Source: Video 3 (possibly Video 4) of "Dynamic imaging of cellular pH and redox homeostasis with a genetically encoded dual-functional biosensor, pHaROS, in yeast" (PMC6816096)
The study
The authors build pHaROS, a fusion of iLOV (redox-sensitive) and mBeRFP (pH-sensitive), and use it to follow pH and redox potential (Eh) together in living budding yeast, Saccharomyces cerevisiae.

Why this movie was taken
It belongs to a set following single wild-type BY4741 cells, without added treatment, through the budding cycle. The probe is targeted to the nucleus (NLS-pHaROS), so the coloured area marks the nucleus. Colours are a pseudocoloured ratio: either pH (mBeRFP 561/488 nm excitation, scale 5.0 to >7.4) or Eh (iLOV signal normalised to maximum mBeRFP, scale -310 to -250, presumably mV); which of the two is not labelled in the frames. Yellow outlines are not explained but probably mark cell boundaries. Single panel, spinning disc confocal, 30 °C, one frame every 5 min, printed clock 0 to 300 min; no scale bar is visible in the first or last frame.

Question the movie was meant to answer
How do the nuclear ratio signal, the position of the nucleus and the cell outlines behave over 5 h?

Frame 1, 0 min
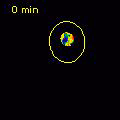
The system is a single budding yeast cell carrying pHaROS in its nucleus. In yeast, the plasma-membrane pump Pma1 exports protons and the vacuolar V-ATPase sequesters them, while NADPH, glutathione and thioredoxin keep the interior reducing. Nuclear pores let protons and small metabolites through, so nuclear pH and redox potential should largely follow the cytosol. The envelope stays intact through yeast mitosis, so the probe can follow the nucleus to the bud neck and through it, as it does in the paper's dividing example. The experiment asks whether this chemistry holds steady through that cycle. A second movie maps the other parameter in this same cell; from the order of the files this one is probably pH.

The cell now appears unbudded, with one smooth, slightly oval outline and one compact, round nucleus, which fits G1, although a tiny or out-of-plane bud could be missed. The nucleus spans nearly 40% of the cell's width and sits off-centre, perhaps displaced by an unlabelled vacuole. Its ratio is patchy, low on one side and higher on the other. A real gradient is unlikely, because protons and small redox couples cross a nucleus this small far faster than the frame interval. Dim signal is more plausible, since the dividing example is similarly speckled.

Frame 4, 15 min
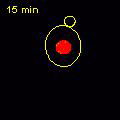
The cell has committed to division and is building a daughter: a bud stands on one pole at 5 min and widens to about a third of the mother's width by 15 min, while the mother's outline keeps its size. In budding yeast, G1 cyclin-Cdk1 polarises Cdc42, and actin cables carry vesicles to that site, sending growth into the bud. The bud is drawn at nearly a quarter of her width when it first appears, so it may have begun slightly before 5 min; the cell is near G1/S. The nucleus stays whole in the mother, slightly farther from the bud.

The nuclear ratio climbs steadily to the scale's ceiling: none of the nucleus is saturated at 0 min, about a tenth at 5 min, over a third at 10 min and nearly all by 15 min. If pH is mapped, as is likely, this means alkalinisation, perhaps from proton pumping or metabolic change around budding. The climb starts before the whole-cell shift at 15 min, so refocusing alone does not explain it. The low values stay on one flank until 10 min, however, so dim probe or channel misalignment may lower the first values.

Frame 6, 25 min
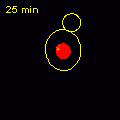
The mother is putting its growth into the daughter: the bud widens from about a third to about half of her width in 10 min, roughly a fourfold volume gain if it is near spherical, while her own outline stays fixed. The bud's round shape suggests that secretion is spreading over its surface; in budding yeast, mitotic cyclin-Cdk1 drives this switch from tip to all-round growth. The nucleus remains single and maternal. It seems to drift from the bud at 20 min, but her outline was reused from 15 min; once it is redrawn at 25 min, the nucleus lies about as far from the bud as before. That is whole-cell drift, with no approach to the neck. The cell is probably in S phase or early G2.

The nuclear ratio stays at the scale's ceiling, even through another whole-cell shift, making a brief refocusing artefact less likely; saturation could hide further changes. Low values survive only at the rim and move from flank to bud-facing edge and back, which weakens the earlier idea of fixed channel misalignment and suggests dim edges or nuclear motion between exposures.

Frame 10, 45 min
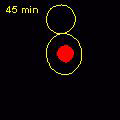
The mother keeps building her daughter, but growth stalls at the end: the bud widens steadily from about half to just over four-fifths of her width by 40 min, then stays that size to 45 min, while her own outline is unchanged. That is again about a fourfold volume gain if the bud is near spherical, now over 15 min. In budding yeast, growth slows near mitosis as secretion is redirected; whether this pause is that switch needs more frames.

The large bud still lacks a nucleus. The single maternal nucleus appears to slip from the neck until 40 min and swing back at 45 min, but the mother's outline is reused until then, so most of this is whole-cell drift. Between redrawn outlines the nucleus stays near mid-mother, so Kar9- or dynein-driven positioning is not yet evident. S phase is probably finished, placing the cell in G2 or before anaphase.

The nuclear ratio remains at its ceiling, and the low rim patch disappears by 30 min without returning, as expected for an edge effect. Nuclear chemistry is therefore sustained at or above the scale limit, with smaller changes hidden.

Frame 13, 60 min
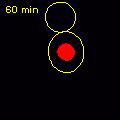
The cell is holding just before nuclear division, with its daughter nearly full-sized but still without a nucleus. The bud gains only slightly by 50 min, from just over four-fifths to about 86% of the mother's width, then stops, so the slowdown noted at 45 min is largely sustained. This fits the reduced surface growth known from budding yeast near mitosis, although nutrient or light stress could also slow it. The bud swings sideways about its neck at 50 min and partly returns, probably passive movement.

The maternal nucleus stays round, roughly constant in size and near the mother's centre, without advancing to the neck or stretching. A hidden daughter nucleus is unlikely, since division should have left the maternal one smaller. G2 or early mitosis remains most plausible; whether a checkpoint is delaying anaphase cannot be told.

The mapped ratio, probably pH, remains at its ceiling, so it does not fall back into range during this pause. That says nothing about the other parameter.

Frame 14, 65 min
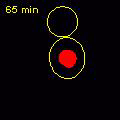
The cell is still holding before nuclear division, and nothing decisive changes in these 5 min. The daughter stays at about 86% of the mother's width, as it has since 50 min, so the growth pause now spans 15 min and looks like a real plateau. The whole mother-bud pair shifts together, which is passive movement.

The nucleus stays single, unchanged in width and about halfway along the mother, no closer to the neck. Its flank away from the bud becomes slightly flattened. A vacuole could be pressing on it, but a small change at the edge of the mask would look the same. It is not the stretch through the neck expected in anaphase.

The bud is at least 60 min old. In the paper's dividing example, a cell with a bud of this age has its nucleus tapered against the neck and enters the daughter 5 min later. This cell is therefore starting to lag, perhaps because of stress or a checkpoint. The nuclear ratio stays at its ceiling.

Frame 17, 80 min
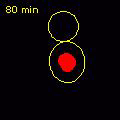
The cell has still not divided its nucleus, although the bud is now at least 75 min old; the paper's dividing example has a nucleus in its daughter 65 min after the bud first appears. Here the single nucleus lies about halfway along the mother, unchanged in width, and nothing reaches the neck or enters the daughter. A block in G2 or before anaphase is most likely, matching the authors' description of this pair of movies as yeast that cannot enter M phase. The cause is unresolved.

The nucleus seems to sink slightly away from the neck until 75 min, then regains its place at 80 min. However, both outlines stay identical from 65 to 75 min and then jump in the direction the nucleus had moved, so the whole cell probably drifted while its outlines were reused. This also weakens my earlier claim of a real growth plateau, since reused outlines could hide slow bud growth.

The nucleus changes from round to angular to slightly tapered away from the bud. A vacuole may be deforming a flexible envelope, but a fluctuating mask edge could look similar; either way, this is not spindle elongation through the neck. The nuclear ratio remains at its ceiling.

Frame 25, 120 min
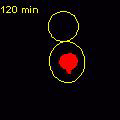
The nucleus is reshaping without dividing: it grows a narrow extension from the side facing away from the bud. It is round at 85 min, tapers by 90 min, forms a nub by 100-105 min, and carries a distinct knob on a neck at 115 min, still present but thinner at 120 min. Reappearing at one site makes the mask-edge flicker I considered at 80 min less likely, and the movie of the other parameter shows it in the same place.

In other work, yeast delayed in mitosis keep making nuclear membrane, and the envelope bulges beside the nucleolus as a flare (PMC10298490). Such a flare could fit here, since the bud is at least 115 min old and still lacks a nucleus. It need not mean mitosis, however: the paper's unbudded cell blocked before S phase also forms a nuclear knob. A pressing vacuole or a spindle elongating wrongly within the mother could also contribute; neither is labelled.

The ratio stays at its ceiling in body and extension alike. Both outlines remain identical to 80 min, so they cannot show whether the daughter is still growing.

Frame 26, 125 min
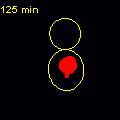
The nucleus may be starting its move toward the bud neck while staying whole. The gap between its bud-facing edge and the neck falls from about 29% to 16% of the mother's length, and that edge becomes a blunt, off-centre shoulder. In budding yeast, Kar9-linked myosin transport and dynein pull spindle-pole microtubules toward the bud, which could draw the nucleus this way. However, the outlines were unchanged from 80 to 120 min and are repositioned only now, so the approach may have built up gradually or partly reflect corrected cell drift. Nothing has entered the daughter, so anaphase has not visibly begun.

The extension opposite the bud persists, moving with the nucleus, which supports a real envelope flare. The bud's outline is also refitted, from about 86% to 89% of the mother's width, within drawing error, so the growth plateau I doubted at 80 min regains some support. The nuclear ratio remains at its ceiling.

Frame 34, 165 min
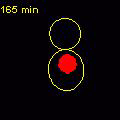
The nucleus has drawn in its extension without dividing: the knob opposite the bud is still clear at 130 min, shrinks to a stub by 140 min, and leaves only a shallow point through 165 min. The envelope membrane may have flowed back into the main nucleus or the connected ER, though the extension could instead have rotated out of focus. Its loss while the nucleus stays undivided does not rule out a flare: knobs come and go in the paper's unbudded cell blocked before S phase. It leaves transient pressure or pulling on the envelope as real alternatives.

The nucleus retreats slightly from the neck and sideways by 145 min, then returns, ending about 10% of the mother's length from the neck. This back-and-forth weakens my 125 min suggestion of a committed approach. The outlines are unchanged throughout, so cell drift could contribute and bud growth cannot be judged.

The bud is now at least 160 min old and still lacks a nucleus, making a prolonged pre-anaphase delay or stress-related arrest more likely. The nuclear ratio stays at its ceiling.

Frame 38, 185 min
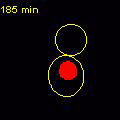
The undivided nucleus is being held near the bud neck rather than retreating from it. It appears to withdraw until 180 min, when its gap from the neck reaches about 25% of the mother's length, but the outlines are static. Once they are refitted at 185 min the gap is about 12%, so nearly all of that movement was whole-cell drift. Against the 16% at the 125 min refit, this supports a lasting neck-side position, so my 165 min doubt about the approach was too strong. Kar9 and dynein probably hold it there, while the spindle has not visibly elongated into the bud.

The daughter, now at least 180 min old, stays at about 90% of the mother's width and shows no nucleus, strengthening a growth plateau and a prolonged pre-anaphase delay. It has pivoted sideways at the neck, probably passively.

The nucleus loses one side along a straight line at 180 min and is whole again at 185 min. That cut, and the low ratio along it, probably reflect processing or motion between exposures; the ratio elsewhere stays at its ceiling.

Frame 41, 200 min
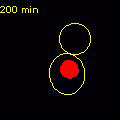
The cell still holds its single, undivided nucleus on the neck side of the mother, with the bud now at least 195 min old. Against the refitted outlines, the gap to the neck is about 12% of the mother's length at 185 min and about 14% at 200 min, which is within drawing error. That supports continued positioning near the neck, probably by microtubule pulling, without visible spindle elongation into the bud. The nucleus becomes rounder, and a small corner opposite the bud at 195 min barely persists, so the flare has not returned.

The daughter rocks about the neck, one way by 190 min and then further the other way by 200 min, while keeping about 89% of the mother's width. The unchanged size strengthens the growth plateau. The rocking is probably passive; a weakened junction could allow it, but these frames show no cytokinesis, and redrawn outlines may exaggerate it.

The nuclear ratio stays at its ceiling. If it maps pH, the prolonged delay brings no visible acidification. It does not exclude reduction: in the companion movie of this cell the other parameter, probably Eh, is mostly lower by now than while the bud was growing.

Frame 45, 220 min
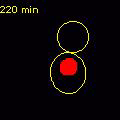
The cell still keeps its nucleus whole and close to the neck, with the bud now at least 215 min old. The nucleus appears to close in until 215 min, when its gap to the neck narrows to about 8% of the mother's length. Once the cell outline is refitted at 220 min the gap is about 12%, the same as at 185 min, so most of that advance was whole-cell drift. The nuclear edge facing the bud is briefly pointed at 205 and 215 min but nearly flat at 220 min, so this is not a spindle-driven stretch into the daughter.

The nucleus narrows gradually by about 8%. A small focus change, probe dimming at the mask edge or modest shrinkage could explain this; no second nucleus appears, so division is not supported.

The daughter swings back across the neck by 205 min and partly returns by 220 min, still about 89% of the mother's width, consistent with passive rocking and arrested growth. The nuclear ratio stays at its ceiling.

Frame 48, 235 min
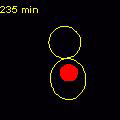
The cell is still held before nuclear division, with its single nucleus kept near the neck and the bud now at least 230 min old. The nucleus seems to drop back by 230 min, widening its gap from the neck to about 21% of the mother's length. Refitting the outlines at 235 min brings this to about 13%, essentially the 220 min value, so the whole cell drifted. A sustained neck-side position fits microtubule-based tethering, probably without productive spindle elongation.

The nucleus regains about half of its recent narrowing and stays round, so the modest shrinkage I raised at 220 min is better read as focus or mask variation.

The daughter swings to the other side of the neck, still about 90% of the mother's width. The contact point also shifts along the mother, which could mean a loosened junction, the pair turning, or redrawn outlines; cytokinesis is not shown. The nuclear ratio stays at its ceiling.

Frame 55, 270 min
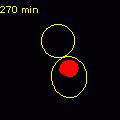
The cell still has not divided its nucleus, though the bud is now at least 265 min old. The nucleus seems to advance mainly after 250 min, but the outlines are unchanged until 265 min. After refitting at 270 min its gap is about 9% of the mother's length, against 13% at 235 min, so a small real approach is possible, with drift explaining the rest. Microtubule pulling could hold it there, but nothing enters the daughter.

The nucleus narrows slightly and shows a faint point opposite the bud at 240-250 min, rounds by 260 min, then ends broader across the mother. Rotation, vacuolar pressure or mask variation could do this; it is neither a lasting flare nor spindle elongation through the neck.

The daughter swings sideways and is refitted from 90% to 95% of the mother's width. That is borderline for redrawing, but after the earlier 86-90% values it allows slow growth, so my "arrested growth" at 220 min was too firm. The nuclear ratio stays at its ceiling.

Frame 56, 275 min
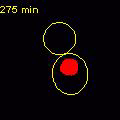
The cell is still held before nuclear division: its one nucleus stays near the neck, and the daughter, now at least 270 min old, has none. Both outlines are refitted here as the pair moves together, so the gap can be compared directly. It goes from about 9% to 12% of the mother's length, back to the values seen at 185-235 min. The small approach I allowed at 270 min is therefore better read as wobble or drawing error around a stable position, probably maintained by microtubule pulling.

The bud's outline falls from 95% back to about 92% of the mother's width. A walled bud is unlikely to shrink this way, so the slow growth I raised at 270 min loses support and the plateau regains it.

The nucleus loses some of its extra breadth and one flank straightens, which vacuolar pressure or a mask edge could explain; it does not stretch toward the neck. The nuclear ratio stays at its ceiling.

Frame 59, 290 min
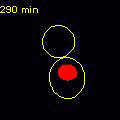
The cell still has one undivided nucleus in the mother and none in a bud now at least 285 min old, so the pre-anaphase delay continues. The nucleus seems to sink from the neck until 285 min, reaching a gap of about 26% of the mother's length, but the outlines stay fixed until then. After refitting at 290 min the gap is about 17%, so much of that retreat was whole-cell drift. The nuclear centre moves only about 3% of the mother's length, suggesting that the nucleus is still held in the neck-side half.

The rest of the wider gap comes largely from reshaping: the nucleus broadens across the mother by 285 min, then flattens along the mother-bud axis at nearly constant area. Vacuolar pressure, rotation or a spindle lying crosswise could do this; none is resolved, and a similar broadening at 270 min partly reversed.

The daughter remains about 92% of the mother's width, supporting the growth plateau. The nuclear ratio stays at its ceiling.

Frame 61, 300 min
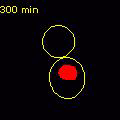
The cell ends the movie as it has stood for hours, with one undivided nucleus in the neck-side half of the mother and none visible in a bud now at least 295 min old. The gap to the neck stays at about 15-17% of the mother's length, but the reused outlines cannot reveal drift or bud growth. Neither anaphase nor cytokinesis is visible in 5 h, consistent with the authors' description of yeast that cannot enter M phase. A checkpoint or stress could explain the arrest. The paper's dividing example, also followed every 5 min, makes light alone a less obvious cause, but these frames cannot separate them.

The nucleus stays broader across the mother than along the mother-bud axis. Its far side and one flank straighten into a corner by 300 min, either from vacuolar pressure or, as probably at 180 min, from mask processing.

The ratio remains at its ceiling, which is above pH 7.4 if pH is mapped. Young yeast mothers average about 7.1 in other work, and cortical pH rises by up to 0.5 units as mothers age (PMC4175738), so the value would be high but not unprecedented. The companion movie's ratio stays within its scale, so only one of the two parameters is saturated.

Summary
A budding yeast cell builds its daughter by polarised secretion, then normally positions its intact nucleus at the bud neck and stretches it through. Nuclear pores should keep nuclear pH and redox close to those of the cytosol. This cell completed the growth half of that programme without visible nuclear division; the authors class it as unable to enter M phase. A bud emerged by 5 min and reached about 86% of the mother's width by 50 min, then changed little. NLS-pHaROS marked a single maternal nucleus throughout. In the paper's dividing example the nucleus enters the bud by 70 min; here it was still mid-mother at 80 min. It lay nearer the neck at the 125 min refit, probably held there by microtubule pulling, and its edge stayed roughly 8-17% of the mother's length from the neck at later refits. A narrow extension opposite the bud formed at 90-120 min and largely withdrew by 140 min. The nuclear ratio, probably pH from the order of the files, rose in steps from mixed values at 0 min to the scale's ceiling by 15 min and stayed there through 300 min. The companion movie maps the other parameter, then probably Eh, in the same cell; it stays within scale and drifts lower, noisily.

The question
The movie answers it partly. Nuclear position and outlines are fairly clear. The bud grows from 5 to 50 min and then plateaus at about 86-95% of the mother's width, rocking about the neck. The nucleus is central at 60 min and near the neck at 165, 235 and 300 min, never visibly entering the daughter. Outlines were reused between refits, so most apparent nuclear swings, including those at 20-45 min, are whole-cell drift, and slow growth is uncertain. The ratio is answered poorly: 0 against 15 min shows a rise, but saturation hides later changes, and the patchy first frame may include dim-probe or masking effects. With no visible nuclear division, the movie cannot describe chemistry across a full cycle.

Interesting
First, a large bud without a nucleus for over 4 h indicates an arrest before anaphase, from a checkpoint, stress or probe burden. I am fairly sure of the arrest: the same kind of movie shows the daughter's nucleus in the dividing example, and neither ratio shows one here. The cause is unknown. Tagged tubulin and histone, lower light doses and mutants of the spindle, DNA damage and morphogenesis checkpoints (mad2Δ, rad9Δ, swe1Δ) would test it.

Second, the nuclear extension at 90-135 min resembles the envelope flare known from mitotically delayed yeast. My confidence is low, because it withdrew while the nucleus remained undivided, and the paper's unbudded, S-phase-blocked cell also makes such knobs. Markers for nuclear pores, nucleolus and vacuole would separate a flare from vacuolar pressure or a misplaced spindle.

Third, the saturated ratio may belong to the arrest: the S-phase-blocked cell's movie is also at or near its ceiling, whereas the dividing example stays within scale. If both map pH, arrested cells may be unusually alkaline. My confidence is low, with one cell of each kind and no proof of cause. Many cells, an unsaturated scale and a calibration in each cell would test it.

Fourth, the nucleus widens from nearly 40% of the mother's width at 0 min to about half by 60 min. The dividing example's nucleus also enlarges while its bud grows, so this probably reflects normal nuclear growth with cell volume. The first mask exaggerates it, because the companion movie shows a larger nucleus at 0 min. Z-stacks with an envelope marker would test it.

